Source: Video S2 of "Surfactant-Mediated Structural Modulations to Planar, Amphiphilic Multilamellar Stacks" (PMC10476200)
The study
The authors mix the bilayer-forming phospholipid POPC with a water-soluble, micelle-forming zwitterionic surfactant (DDAPS or O-Lyso-PC) at various molar ratios, dry the mixtures on solid supports, and examine how they organise when hydrated by water vapour, using X-ray diffraction, microscopy and atomic force microscopy. There are no cells in this system.

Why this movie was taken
It belongs to a set in which dried films are instead hydrated with bulk liquid water. Here the film is 1:1 (molar) POPC:DDAPS on a cleaned borosilicate glass support; 10 µL of deionized water is placed directly on top. Imaging is label-free brightfield in greyscale (20X air objective, inverted microscope), with no fluorescent dye, so contrast comes from optical differences in the material. Single panel. Scale bar 20 µm. Frame interval and total duration are not stated; many of the 1128 frames are repeats.

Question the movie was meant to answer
What happens to the appearance and structure of a dried 1:1 POPC:DDAPS film on direct contact with liquid water?

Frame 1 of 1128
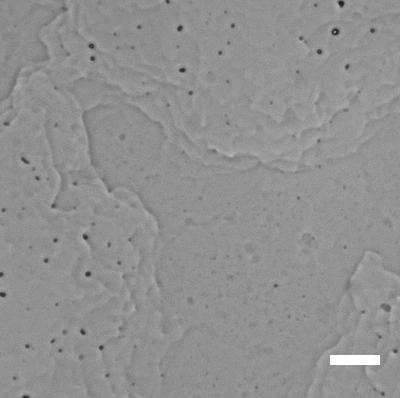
The film is a dried stack of two amphiphiles on glass. POPC, with two chains and a roughly cylindrical shape, favours flat bilayers; DDAPS, with one chain beneath a zwitterionic sulfobetaine headgroup, favours curved micelles in water. With almost no water to feed the headgroups, such mixtures generally pack as lamellae, so the surfactant's preference for curvature stays suppressed. Liquid water should release it: water hydrates the headgroups and pushes the layers apart, while DDAPS can dissolve out as monomers and micelles, possibly carrying POPC with it. The experiment asks whether the equimolar film swells, sheds bilayer structures such as tubes or vesicles, or dissolves into mixed micelles.

For now the film looks dry, or at least not visibly swollen. It lies in terraces, with irregular, sharp step edges bounding overlapping sheets around a smoother, lower-relief area that is probably thinner film, though bare glass cannot be excluded. Steps visible in brightfield probably represent many stacked bilayers, since a single bilayer of about 4 nm would give very little contrast. Small dark spots dot mainly the terraced regions; they could be pits, trapped air or unmixed aggregates, and without a label their composition is unknown. No tubes, vesicles or advancing water front are visible.

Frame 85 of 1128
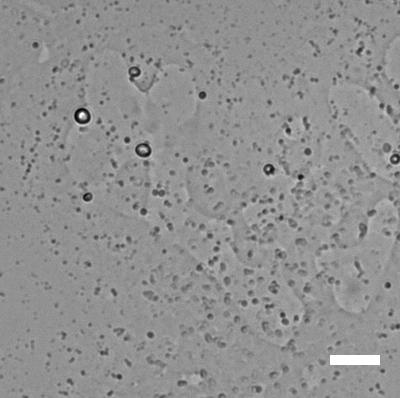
Water reached the film late in this interval and reorganised it abruptly: the dry terraces held unchanged through frame 71, yet by frame 73 none can be recognised. Hydration probably swelled the headgroup layers and made the film fluid, because it first becomes a fine mottle of patches only a few microns wide, crowded with dark bodies. These patches then merge, reaching about 10–15 µm by frame 77 and becoming large, smooth-edged lobes 20 µm or more across by frames 83–85. That coarsening is the behaviour expected when fluid sheets touch, coalesce and round up under edge tension. Some of the lost relief is optical, since lipid contrasts less with water than with air.

Hundreds of bodies about 1–3 µm across remain between and over the lobes. They are probably vesicles or lipid–surfactant aggregates shed from the film; mixed micelles, only nanometres wide, would be invisible. The largest ringed droplets form in place: open, crescent-shaped folds between merging lobes at frames 79–83 close into rings by frames 83–85. They are therefore more likely curled-up lipid–surfactant material than trapped air. Loss of DDAPS into the water is likely but not shown.

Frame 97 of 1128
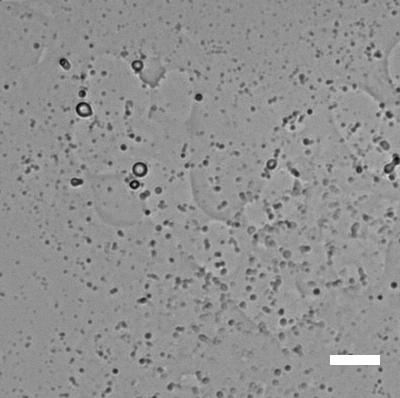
The hydrated film has entered a slower phase: the remaining sheets relax while the material they have shed moves and changes shape. One large ring, oval at frame 85, rounds up by frame 87, whereas another becomes pointed by frames 95–97 and a compact body near it grows a short tail. Air bubbles this small should be pulled spherical unless pinned, so these shapes further favour soft, probably multilamellar, lipid–surfactant droplets. Tails could be early tubular outgrowths, or simply neighbours sticking together.

Sheet edges are still mobile. The sharp notch between two lobes in the upper part of the film opens into a blunter cup with tiny beads along its rim, consistent with edge tension and perhaps with material rolling up or budding there. By frame 97 a faint rounded rim also closes over the cup, so the notch looks like a separate small patch held between the lobes rather than a simple gap. Lobes on the lower right fade, possibly thinning as DDAPS and some POPC dissolve, although focus or flow could contribute. Micron-sized bodies remain abundant, so complete solubilisation into micelles has not occurred.

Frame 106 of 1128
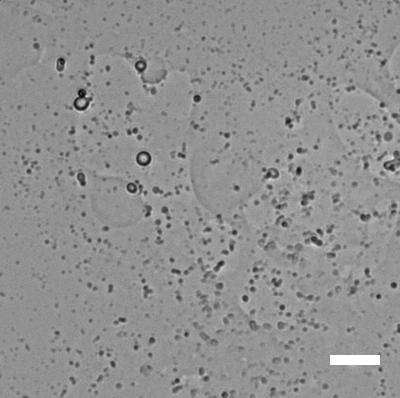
The hydrated film keeps behaving as a fluid, its sheets rounding up while the bodies it shed diffuse and stick together. The beaded, pointed notch between the two upper lobes smooths into an even arc, as edge tension would produce, and a few beads now sit just outside the rim. They may have detached there, or the edge may simply have withdrawn past them. A broad, dimmer sheet to the right also shows a clearer, rounder lower margin and fewer dark bodies over its face. Others line up beside nearby edges, perhaps swept there by the moving margins or held by adhesion.

The pointed ring keeps its point, which turns with the droplet from its lower side to its upper side while a small neighbour attaches. A passing deformation would have relaxed under tension, so the point is more likely an attached particle or a stable short protrusion, and it does not lengthen into a tube. The tailed body below turns as a unit without lengthening, so its tail can be read the same way. No long tubes have appeared, and abundant micron-sized bodies still rule out complete solubilisation.

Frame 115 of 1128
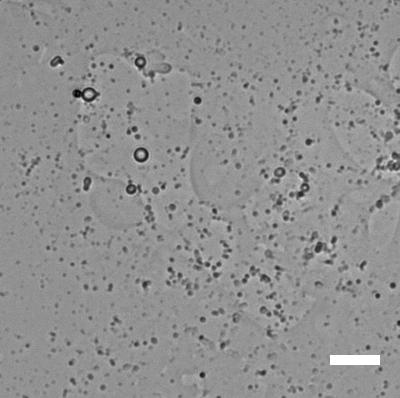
The hydrated film is still flowing, and its two upper lobes now join into one sheet. The seam between them is no longer visible by about frames 107–109, and the dark margin at the bottom of their notch advances roughly 6 µm, as edge tension would drive when two fluid sheets coalesce. The notch is squeezed rather than erased: by frames 112–115 its lower part is a blunt finger about 8 µm long, while a faint rounded dome persists above it. Uneven adhesion to the glass, or material trapped in the notch, may keep it from closing.

The dimmer sheet to the right also relaxes, its lower margin withdrawing about 4 µm. Further down, shed bodies gather in short arcs around rounded patches, strengthening the case that moving or sticky sheet edges collect them. An oval ring there becomes rounder, as a soft droplet or vesicle under tension would.

The upper ring pivots with its neighbour and still carries its small point, so a short protrusion or attached particle remains possible. Long tubes are still absent, and the shed bodies show no obvious decline.

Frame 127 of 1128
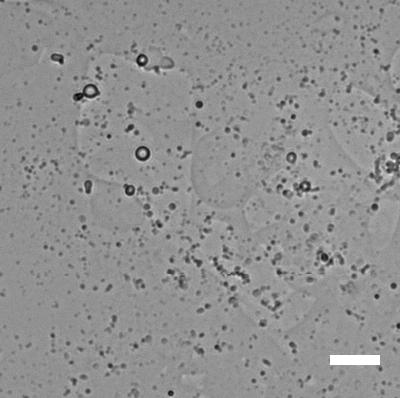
The shed bodies are now sticking to one another while most sheets relax only slightly. The open arcs I attributed to sheet edges lose their shape, and by frames 125–127 some of their members have packed into a short, crooked chain. Small bodies also stay crowded around one ringed droplet and around a dense body below it, jostling without visibly merging. Adhesion between bodies, brought together by diffusion or weak flow, therefore explains the grouping at least as well as edge collection. Attraction between lipid surfaces is a plausible cause, but no fusion is shown.

In the upper film, the blunt finger shortens from about 9 to 6 µm and becomes a rounder bulb, as edge tension would produce, still beneath its faint dome. The dimmer sheet to the right completes its upper margin by frame 127 and becomes an oval about 30 µm tall, the shape a fluid sheet takes as its edge shortens. The nearby ringed droplet turns with its dark neighbour and keeps a small point on the opposite side, favouring durable attached particles or a short protrusion over a growing tube. Abundant bodies still argue against complete solubilisation.

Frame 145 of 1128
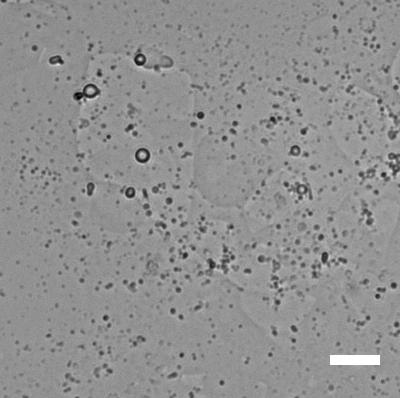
The shed bodies now behave as a loose, reversible aggregate, while the sheet outlines hold almost still, their margins moving less than about 1 µm. The crooked chain I described bends into an arch by frame 130, becomes a more closed cluster through frames 136–142, then loosens by frame 145. Its members therefore seem to be held by weak contacts that thermal motion or gentle flow can rearrange; they are not visibly fusing into one body.

Near the right edge, a strand over 10 µm long hangs from a cluster at frame 130, separates from it by frame 133 and collapses into a compact clump by frame 136. A row of adhering particles is the simplest reading, though a short beaded tube retracting under tension is possible.

A rod about 4–5 µm long swings around its ringed droplet and persists without clear growth, making it the better candidate for a short tubule, or else a stuck row of bodies. Complete solubilisation is still absent.

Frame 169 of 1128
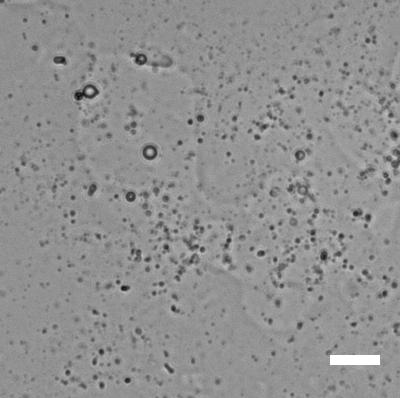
The sheets are now rearranging slowly, while the shed bodies keep exchanging neighbours. The bulb-shaped gap in the upper film keeps almost the same outline, but the dimmer oval sheet to the right creeps away from the central sheet, its left and lower margins each moving about 1 µm. Edge tension or spreading of the neighbouring sheet could drive this, slowed by drag or adhesion at the glass. The sheets vanish near frame 157 only because focus shifts; their edges return in nearly the same places by frame 161, so they did not dissolve.

The loose cluster beneath the dim sheet arches again through frames 149–153, then spreads into short chains and separate bodies by frames 161–169, further evidence for weak, reversible contacts rather than fusion. The large round droplet within the central sheet stays put until frame 165, then shifts about 3 µm by frame 169, whereas the ring pair above it hardly moves. It may have slipped from a weak attachment or been nudged by flow, with the pair more firmly held. The rod I favoured as a tubule is blurred but still attached at frame 169, now a thin tail beside its ringed droplet. It has not grown, so a stuck row of bodies remains possible. Bodies remain abundant.

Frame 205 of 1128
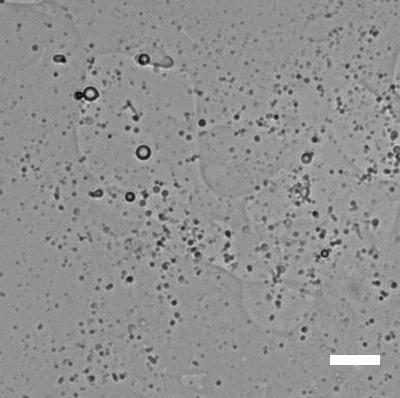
The film remains in its slow phase, with weakly adhering bodies regrouping around slowly moving sheets. As focus sharpens by frame 175, the central sheet's outer edge is where it was, further evidence of adhesion to the glass. Its inner edge is not fixed: the dimmer oval beside it withdraws another 1–2 µm at its left and lower margins. The upper gap changes little, keeping a hook and a round bulb about 5 µm wide beneath its faint dome, so any closing there has nearly stopped. Below the dim oval, a rounded pocket about 12 by 18 µm can now be traced, with bodies lining its right margin, as if a sheet edge collects or holds them.

To the right, small bodies collect on one side of a ringed droplet, which changes from round to a narrow oval by frame 181 and stays so. A soft, probably low-tension membrane pulled by its attached neighbours would deform this way, although tilting could contribute. Nearby, a dense body looks like a small ring by frames 199–205; swelling or a change in height could explain that.

The large droplet slides most of the way back, about 2.5 µm, by frame 193 and then holds still, which fits slipping and re-sticking. A straight, thin rod about 6 µm long, distinct inside the central sheet from frame 193, joins two bodies and could be a short tubule or tether. Bodies remain abundant.

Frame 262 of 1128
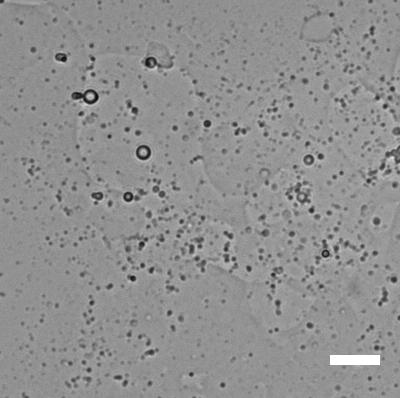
The central sheet keeps widening slowly at the expense of its dim neighbour, whose left margin withdraws about another micron while the central sheet's outer edge stays fixed. In the upper film, the hook, bulb and faint dome persist until about frame 255; then the dome's rim sharpens and rises about 1–2 µm, so that by frame 262 hook and dome read as one rounded patch roughly 10 µm across. Its outline was already present at nearly this size, so this is a modest rearrangement rather than a new opening, perhaps a small withdrawal or thinning of the sheet there. The neighbouring ring shifts about 3 µm along the patch's lower margin, probably carried with it. Near the upper right, another rounded patch traced faintly before gains a more complete outline with small bodies along it, although sharper focus could contribute.

Among the shed bodies, the narrow oval droplet becomes round again by frames 243–262 despite its crowded neighbours, consistent with a soft membrane recovering, or with rotation. Just above it, a ring loses its attached neighbour by frame 253, showing that contact was reversible. Inside the central sheet, one of the two bodies on the thin rod moves up beside the other, as though sliding along it. Bodies remain abundant.

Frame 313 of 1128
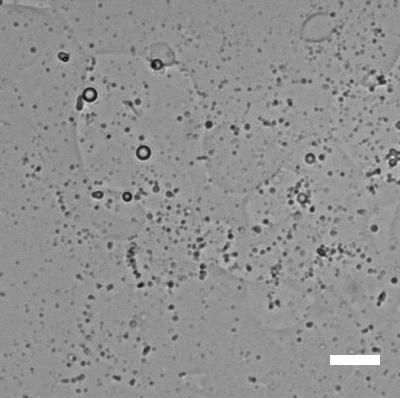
The film goes on relaxing slowly: the upper patch keeps its dome shape and its width of about 10 µm, consistent with edge tension balanced by adhesion to the glass. The ring on its margin slides about 2 µm along it by frame 279 and then stays attached, which suggests a mobile contact. Below and to the right, the dim oval sheet withdraws a further 1–2 µm from the central sheet.

Among the shed bodies, a crooked column about 15 µm long draws together below the central sheet over frames 279–305 and persists through frame 313. Its separate beads favour chain-like adhesion over a continuous tubule. Inside the central sheet, the body that had moved along the thin rod shifts to its side by frame 279, leaving the rod itself exposed: straight, smooth, about 5 µm long and anchored in the same place and direction. That makes a short tubule or tether a better reading than a chain of beads. The elongated neighbour of the large upper-left droplet swings from its side to beneath it over frames 279–305 without clear lengthening, so it is probably a pivoting attached body. Farther right, a small dark ring becomes an irregular clump by about frame 296; crowding or a height change is likelier than proven fusion. Bodies remain abundant.

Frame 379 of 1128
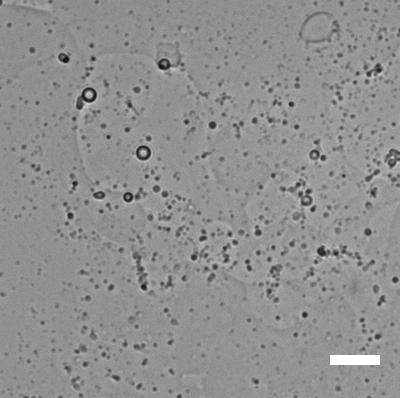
The upper patch loses its domed outline, so edge tension alone cannot be setting its shape. It stays rounded through about frame 346, then its sides straighten until it looks almost square by frame 379, still only about 9–10 µm wide. Local adhesion to the glass or to underlying layers probably pins parts of the margin while others move. Its ringed droplet slides about 3 µm along the lower margin without leaving, which again fits a mobile contact.

Elsewhere the sheets rearrange slowly. The dim oval's left margin retreats about 2 µm more as the central sheet widens toward it, while its lower margin has nearly stopped. Below and right of the central sheet, a rounded margin becomes clearer among the clustered bodies by frame 379; sheet movement there is possible, but focus could also reveal it.

The beaded column persists but shifts slightly, so its contacts outlast those of the earlier loose cluster. The thin rod inside the central sheet is equally durable, keeping its place, direction and length of about 5 µm. Bodies crowding the ringed droplet to the right gather more on its upper side, showing that their contacts remain rearrangeable. Long tubes are absent, and the many bodies that remain argue against complete solubilisation.

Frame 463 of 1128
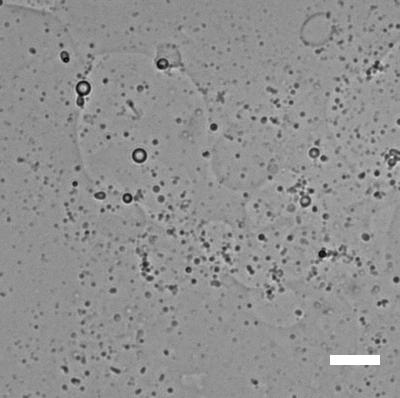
The film is still relaxing slowly, and some sheet corners now round off. A lobe about 28 µm wide in the lower part of the film draws in the pointed corner on its right side by about 4 µm between frames 379 and 463, and the open outline near the upper right changes from a D-shape to a rounder loop by frames 449–463. Edge tension would drive both. The smooth lower margin of the dim oval right of the central sheet now holds still, so its long retreat has almost ended. The small upper patch keeps its squarish outline and barely grows, as expected if parts of its margin stay pinned.

The shed bodies still rearrange. The beaded column lasts through frame 449, then is shorter and more compact by frame 463, so its contacts are longer-lived but not fixed. The large upper-left droplet shifts about 3–4 µm, mostly before frame 400, with its attached neighbour swinging beneath it. The central droplet, which had not moved measurably since about frame 193, jumps about 2 µm after frame 435 and stops again. Both fit adhesion that holds and then slips. No fusion or long tubes appear, and abundant bodies still argue against complete solubilisation.

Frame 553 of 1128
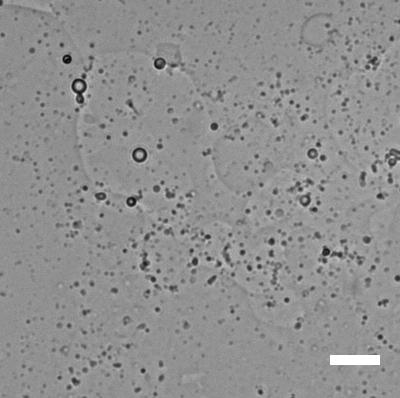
The film stays in slow relaxation, with its sheet margins held while a weakly adhering population of bodies rearranges. The dim oval right of the central sheet keeps its left and lower margin, and the outline around the crowded ringed droplet, clear at frames 493–508, is fainter but still traceable by frame 553, so those sheets have not coalesced. The small upper patch stays squarish without expanding, which again fits local pinning.

Some shed bodies become more ordered. Below the central sheet, the beaded column and other bodies stand around a clearer area about 18 µm across, as though they collect along an edge too faint to see, while a short, curved chain lines the right margin of the nearby pocket. Visible beads favour end-to-end adhesion over a growing tubule, although the thin rod inside the central sheet also persists.

The two-lobed body at upper left shortens from about 5 to 4.7 µm, then becomes round and about 4 µm wide between frames 501 and 505, and stays round. Its narrow axis widens as its long axis shrinks, as expected for two droplets merging at constant volume; turning end-on would explain the widening less well, though it is not excluded. Bodies remain abundant, so solubilisation is still incomplete.

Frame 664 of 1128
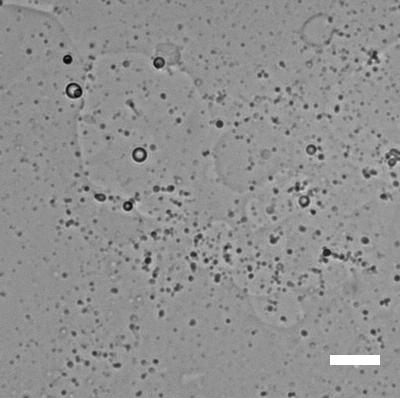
The film's sheets hold nearly still, while its shed bodies make, break and occasionally deepen their contacts. The outline around the crowded ringed droplet sharpens again by frames 645–664 in the same place, so its fainter spell was probably a focus effect. Below it, the rounded lobe, now about 20–25 µm across, keeps the smooth right side it had gained by losing its corner. The small upper patch stays about the same size, still apparently pinned.

The large upper-left droplet slips about 2 µm after frame 609. As it does so, its attached neighbour folds onto it between frames 625 and 653, the pair shortening from about 10.5 to 7 µm, until the neighbour shows only as a dark wedge within the droplet's outline. The neighbour has probably rolled above or below it, or is being wrapped or merged; a single focal plane cannot separate these. The curved chain on the pocket margin keeps most of its dark core while nearby beads separate, which favours adhesion of mixed strength over tubule growth. Bodies remain abundant, so solubilisation is still incomplete.

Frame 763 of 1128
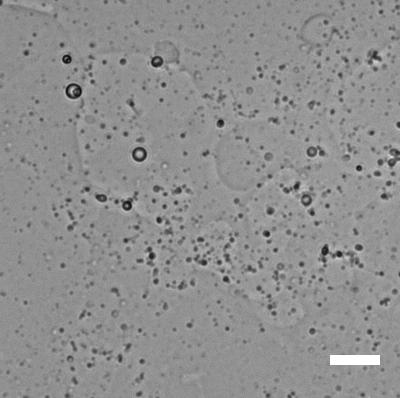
The film has settled into a nearly arrested state: its sheets keep their places while weakly attached bodies exchange partners around them. The small upper patch loses its squared corners and becomes rounder, yet stays about 9–10 µm wide with the ringed droplet still on its margin. Edge tension can evidently still reshape this boundary, while adhesion or trapped material keeps the opening from spreading or closing. The lower lobe, smooth at frame 664, has a less even margin by frames 730–763. It may be catching on bodies or the glass, although its contrast is too faint to be sure.

Contacts among the shed bodies differ in strength. A short column beneath a small ring lines up by frame 713 and loosens by frame 763, whereas the chain beside the dense body on the right keeps its core in place and only rearranges its trailing beads. Weak contacts and a few durable ones therefore coexist, and visible beads again argue against tubule growth in the chain. The neighbour overlapping the large upper-left droplet stays at its lower right within the outline, showing a durable association but not proven engulfment. Bodies remain abundant, so solubilisation is still incomplete.

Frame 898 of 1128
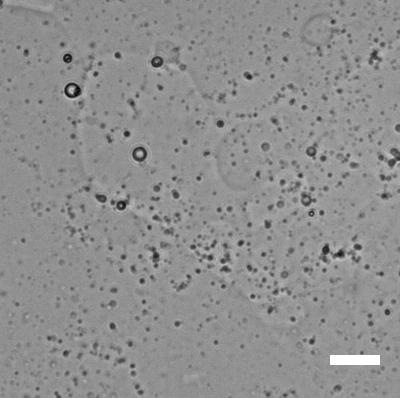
The film stays nearly arrested, with its sheets held in place and only weak contacts rearranging. The margins of the central sheet and of the patch to its right keep their positions, and the small upper patch keeps its size and its ringed droplet even as its contrast fades. The outline of the lower lobe remains traceable through frame 875 but is hard to follow by frame 898; with other edges also softer, focus is a likelier cause than dissolution.

Contact lifetimes differ among the shed bodies. A short bent row below the central sheet persists throughout, and the dense clump to its left keeps its core while the beads trailing below it disperse. Some bodies are therefore probably anchored to the film or glass, and others held only loosely. A droplet at the central sheet's lower edge slips about 1 µm by frame 785, then moves little. The body overlapping the large upper-left droplet remains a dark wedge at its lower right, bulging slightly past the outline at times, so the association is durable but still shifts; partial wrapping or stacking fits better than a freely swinging neighbour. Bodies remain abundant, so solubilisation is still incomplete.

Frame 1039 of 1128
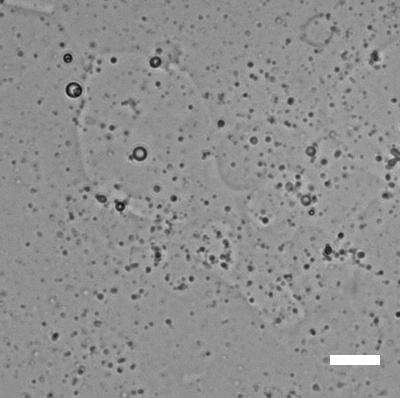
The film stays nearly arrested, and the lower lobe confirms it: its margin is traceable again by frame 945 and still present at frame 1039, so its earlier fading was focus rather than dissolution. Adhesion to the glass probably keeps most edges in place. The upper-right loop does become more angular by frame 1039, with bodies at some of its corners, perhaps because they locally pin its rim.

The pocket below the dim patch still has the outline it showed hundreds of frames ago, roughly 12 by 18 µm, and its bodies keep jostling inside or along its margin without spreading out. Similar groups persist around the ringed droplet and in the lower lobe. Sheet edges may therefore help confine them, perhaps as shallow pockets or blisters, a better explanation for this durable crowding than weak attraction alone, although one focal plane cannot show enclosure.

Inside the central sheet, the thin rod keeps its place while another body joins its head by frame 1039, giving it a bent look. The dense chain to the right also keeps its line of beads, with only its neighbours changing. Abundant bodies still argue against complete solubilisation.

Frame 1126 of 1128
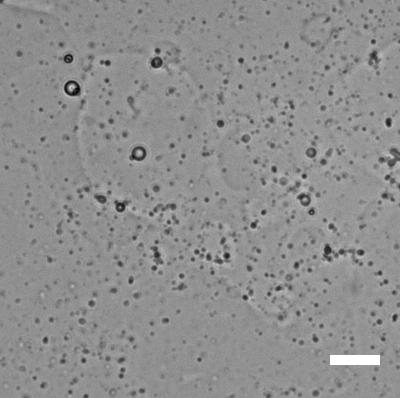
The film ends the movie as a nearly arrested, fluid deposit, neither fully dissolved nor drawn out into long tubes. The cluster in the pocket below the dim patch supports local confinement: its bodies keep rearranging throughout and gather toward the lower side by frame 1126, yet remain a distinct group within the faint outline. A shallow pocket would explain this, although adhesion to the film could also hold them there.

Contacts elsewhere stay weak. Bodies near the lower edge of the central sheet line up into a short row by frames 1111–1126, while a dense body below the crowded ringed droplet shifts by a micron or two and changes its attached neighbours. The thin rod inside the central sheet loses the extra body at its head and again shows a rounded head and a smooth tail in the same place and direction, so a short anchored tubule remains the better reading.

Liquid water thus converted dry terraces into smooth, pinned sheets and abundant micron-sized bodies, probably vesicles or lipid–surfactant droplets. About 15% fewer bodies can be resolved than in the earlier slow phase, but edges are softer too, so focus could account for this. Some DDAPS and POPC may have left as mixed micelles, but these would be invisible here.

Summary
Drying packs POPC, which favours flat bilayers, and DDAPS, which favours micelles, into a stacked film, probably lamellar. Water hydrates the headgroups and lets the surfactant dissolve, so the film can swell, flow and shed material. Times are frame numbers because the frame interval is not given.

The dry terraces stayed unchanged through frame 71. By frame 73 water had replaced them with a fine mottle of small patches and hundreds of bodies about 1–3 µm across, probably vesicles or lipid–surfactant droplets. The patches merged into smooth lobes 20 µm or more across by frames 83–85, while curled folds between them closed into large ringed droplets. Two upper lobes joined by about frame 109, and other edges rounded, as edge tension in a fluid film would produce. Movement then slowed rather than stopping at once: a dim oval sheet withdrew about 7–8 µm from frame 127 to about frame 463 as the central sheet widened beside it, and barely moved afterwards. A small patch in the upper film, outlined from about frame 95, kept a size near 10 µm while its shape changed. Bodies formed and broke chains and clusters throughout. They were still abundant at frame 1126, and several apparent losses of sheet edges proved to be focus changes.

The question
The movie answers the question partly. Its answer on appearance is clear: direct contact with water destroys the jagged terraces within two frames (71–73), and coalescence over the next dozen frames leaves rounded, thin-looking outlines among many micron-sized bodies, an appearance that lasts to frame 1126. The film neither dissolves completely nor produces obvious long tubes; one thin rod about 5 µm long, anchored from frame 193 to the end, may be a short tubule. In the companion movie of POPC alone, broad sheets and large rounded compartments appear instead, without a comparable burst of small bodies, so the surfactant probably promotes the fragmentation, although that movie changes field and focus.

Its answer on structure is weak. Unlabelled brightfield cannot show whether the outlines are sheets or flattened vesicles, whether the bodies are hollow, or how POPC and DDAPS divide between them. Mixed micelles would be invisible, so partial solubilisation is likely but unproven. The first break-up of the terraces was too fast to follow.

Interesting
1. Groups of bodies stay within or along rounded outlines, including a pocket of about 12 by 18 µm that keeps its place from frames 175 to 1126. The outlines may be blisters or giant vesicles enclosing smaller ones, rather than flat sheets. Confidence is low to moderate. Confocal stacks with a lipid dye, a water-soluble dye outside and particle tracking would test enclosure.

2. Fast reorganisation is followed by slowing and near arrest, and large droplets stick and slip: one did not move measurably from frames 193 to 435, jumped about 2 µm, then held to the end. Early DDAPS loss could leave a POPC-rich film that resists further dissolution, although adhesion alone could stop the sheets. I am confident of the slowing but not of the cause. Measuring both amphiphiles in the water over time, or adding DDAPS after arrest, would help separate these.

3. Most contacts between bodies are reversible (for example frames 127–169), but some last: a beaded chain persists from about frame 289 to 1126, a two-lobed body becomes a single round one at frames 501–505, and another body folds onto a large droplet at frames 625–653. The last two could be rare mergers, which brightfield cannot prove. Confidence in reversible contact is moderate to high, and in merging low to moderate. Tracking at different salt concentrations, plus a lipid-mixing assay, would test attraction and fusion.

